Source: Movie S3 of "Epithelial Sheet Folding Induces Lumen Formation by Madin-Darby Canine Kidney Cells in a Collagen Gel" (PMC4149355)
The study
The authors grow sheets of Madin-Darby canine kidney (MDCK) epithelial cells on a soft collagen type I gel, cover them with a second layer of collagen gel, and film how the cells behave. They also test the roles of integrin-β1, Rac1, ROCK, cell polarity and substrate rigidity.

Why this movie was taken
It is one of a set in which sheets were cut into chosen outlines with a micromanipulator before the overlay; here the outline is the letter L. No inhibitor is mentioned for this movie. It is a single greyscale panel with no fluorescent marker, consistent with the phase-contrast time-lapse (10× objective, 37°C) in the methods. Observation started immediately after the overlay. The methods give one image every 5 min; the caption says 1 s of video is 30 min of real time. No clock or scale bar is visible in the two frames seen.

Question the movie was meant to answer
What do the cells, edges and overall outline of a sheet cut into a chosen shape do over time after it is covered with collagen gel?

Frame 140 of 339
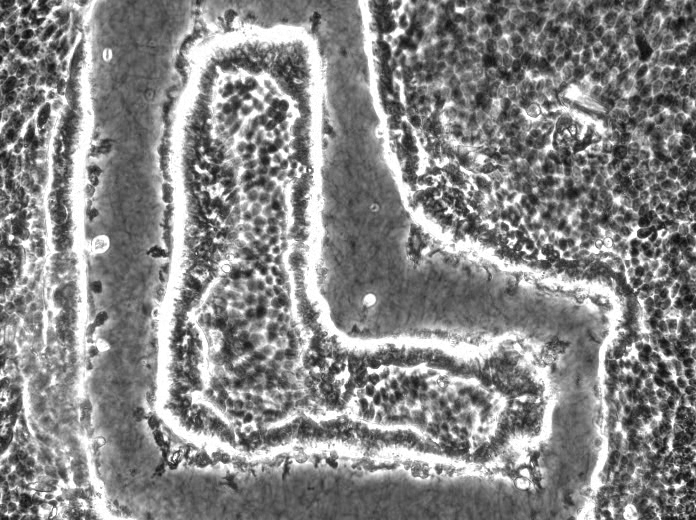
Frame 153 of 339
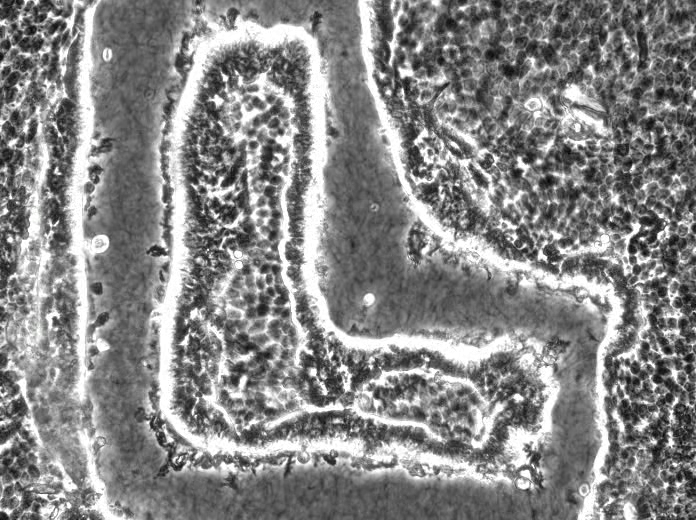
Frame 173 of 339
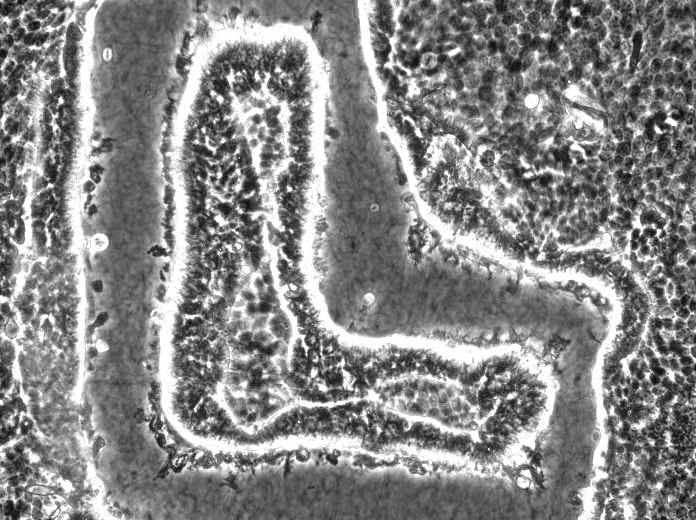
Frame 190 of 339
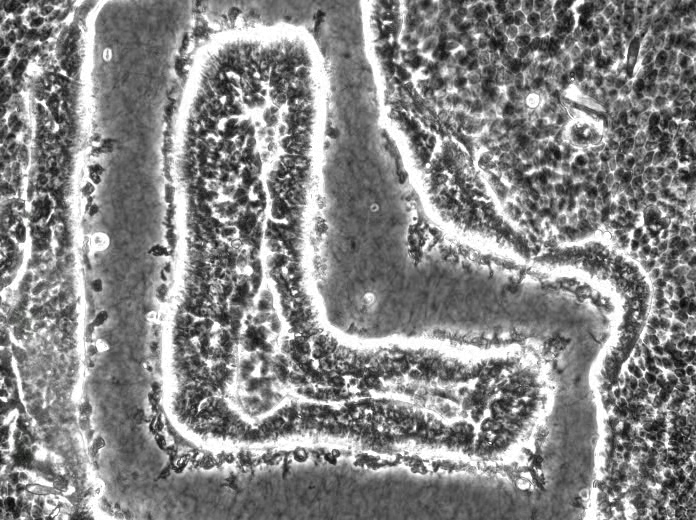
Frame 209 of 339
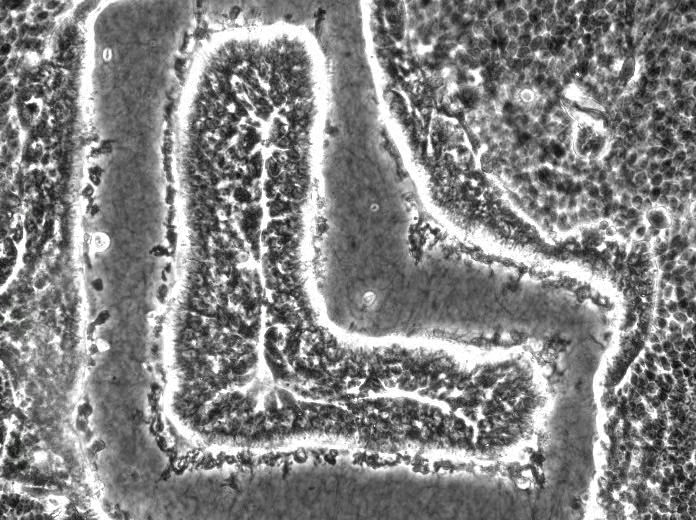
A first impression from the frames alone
The area budget does not close by rigid folding: uncovered cells look larger and paler as flaps cover them. The frames show the L outline moving only slightly while flaps cover nearly the whole interior, so a two-layer reading requires close to twice the original layer area within about 7 h. MDCK proliferation is normally too slow to supply that. In the close-up of the foot, the last uncovered cells (about frames 136-190) look broader, flatter and paler than the dense cobblestone of frames 1-58, and cells just ahead of the larger sheet's front look similar. I infer that the lower layer stretches, or that cells roll outward and over the margin like a tank tread, so folding would be coupled to sheet-wide spreading. The notes do not address where the second layer's area comes from.

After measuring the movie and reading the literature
Where a folding cell sheet finds extra area
A kidney-cell sheet that folds over itself under collagen covers almost twice its original area; its still-uncovered cells turn paler but expand in only one of three places measured, and the paper itself already reports the doubling and attributes it to flattening of the upper-layer cells.

The first reader asked a sound question: if an L-shaped MDCK sheet keeps its outline while flaps cover its interior, where does the second layer come from? The geometry holds. The footprint shrinks about 6% while coverage becomes nearly complete, so covered layer area approaches 1.9 times the original; Movie S1 gives about 1.7.

The cell-level observation is weaker. Uncovered cells in both L patches measured become paler from about frame 126, while bare gel and distant cells barely change. They also lose sharpness, and blur alone raises apparent cell size. Texture tracking finds clear expansion in 1 of 3 L regions: the corner, 1.22 in area by frame 126, reproduced on backward tracking and confined mainly to its left half. The foot gives about 1.1 and the stem no expansion, though the stem is disturbed by a flap. Movie S1, in four windows, and early Movie S6, in six, show no comparable stretch and no outward stream. Sheet-wide stretching or a tank tread is therefore not supported; a local corner stretch is, in one movie.

Side views of one colony edge in Movie S2 suggest where the material comes from. The rim turns over and retreats inward, the flap lengthens, and projected section area to frame 208 changes between -9% and +7% depending on threshold. Each stacked layer is about a fifth thinner than the original. This fits redistribution without proving a closed budget, and section area rises later when another leaf enters the view.

The source paper already poses and answers this question. It says the colony keeps its area and the monolayer doubles in surface; it finds few mitoses, folding under roscovitine, and flatter cells in the top layer than in the bottom. It reports that cells distant from the edge rarely migrate. Sections of this very L show two complete layers. The disagreement with the first reader is which cells flatten: the paper says the top layer, and the movies mostly agree that the lower layer changes little.

Cause remains untested here: I had no cell counts, volumes or divisions, and I did not measure upper cells. The paper's own score is 20 cells, and upper cells in the finished L look tall. Whether flattening alone pays for the doubled area is a quantitative loose end, not a new phenomenon. I judge the finding partly confirmed, its core already in the source paper, and its interest low.

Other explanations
1. Lower layer stretches sheet-wide and supplies the area (10%): for, corner 1.22 in 1 of 3 L regions. Against, foot 1.08-1.10, S1 and S6 windows near 1, bottom cells about 90% columnar in the paper. Even 1.22 everywhere would not supply a doubling.
2. Whole-sheet tank tread over the margin (5%): against, no outward interior flow, near-vertical interior tracks in the Fig 2B kymograph, paper says distant cells rarely migrated. Turning at the rim is seen in S2.
3. Proliferation (10%): against, few phospho-histone cells and folding under roscovitine. Left open in part, because the drug-treated colony shown is not closed at 10 h and I did not count divisions.
4. Incomplete lower layer (under 2%): against, Fig S2B sections of this L show two layers.
5. For the pale, broad look alone, defocus and flap halo as the main cause (about 50%): sharpness falls as brightness rises; not separable in phase contrast. Remainder: mixed contributions.

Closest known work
PMC4149355 (opened, passages): same movie and same area-doubling question, with proliferation tests and flattening as the answer; it differs in putting the flattening in the top layer, not the uncovered lower layer. What is left as new is only the local corner stretch. PMC8016639 (opened, keyword passages): MDCK lobules and tubules with soluble matrix over days; no sheet fold-over or area budget in the passages read. PMC4231087 and PMC3269740 (not opened, search results only): related topics. Three searches.

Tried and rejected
Autocorrelation and watershed as cell-size measures: follow a synthetic zoom but also rise with blur. Flow after frame 126 and stem flow: flaps enter the windows. First side-view thickness measure in S2 caught the drawn box lines; redone with them masked. Hand counts from enlarged crops: S1 borders too indistinct. S6 windows were set from Fig S2A and cover an early stage only; falls to 0.88-0.93 in 4 of 6 windows were not examined further. L clock: matching by eye to Fig S2A suggests roughly 25-30 frames per hour, so frames 126-209 span about 3 h and coverage takes about 8 h (inference).

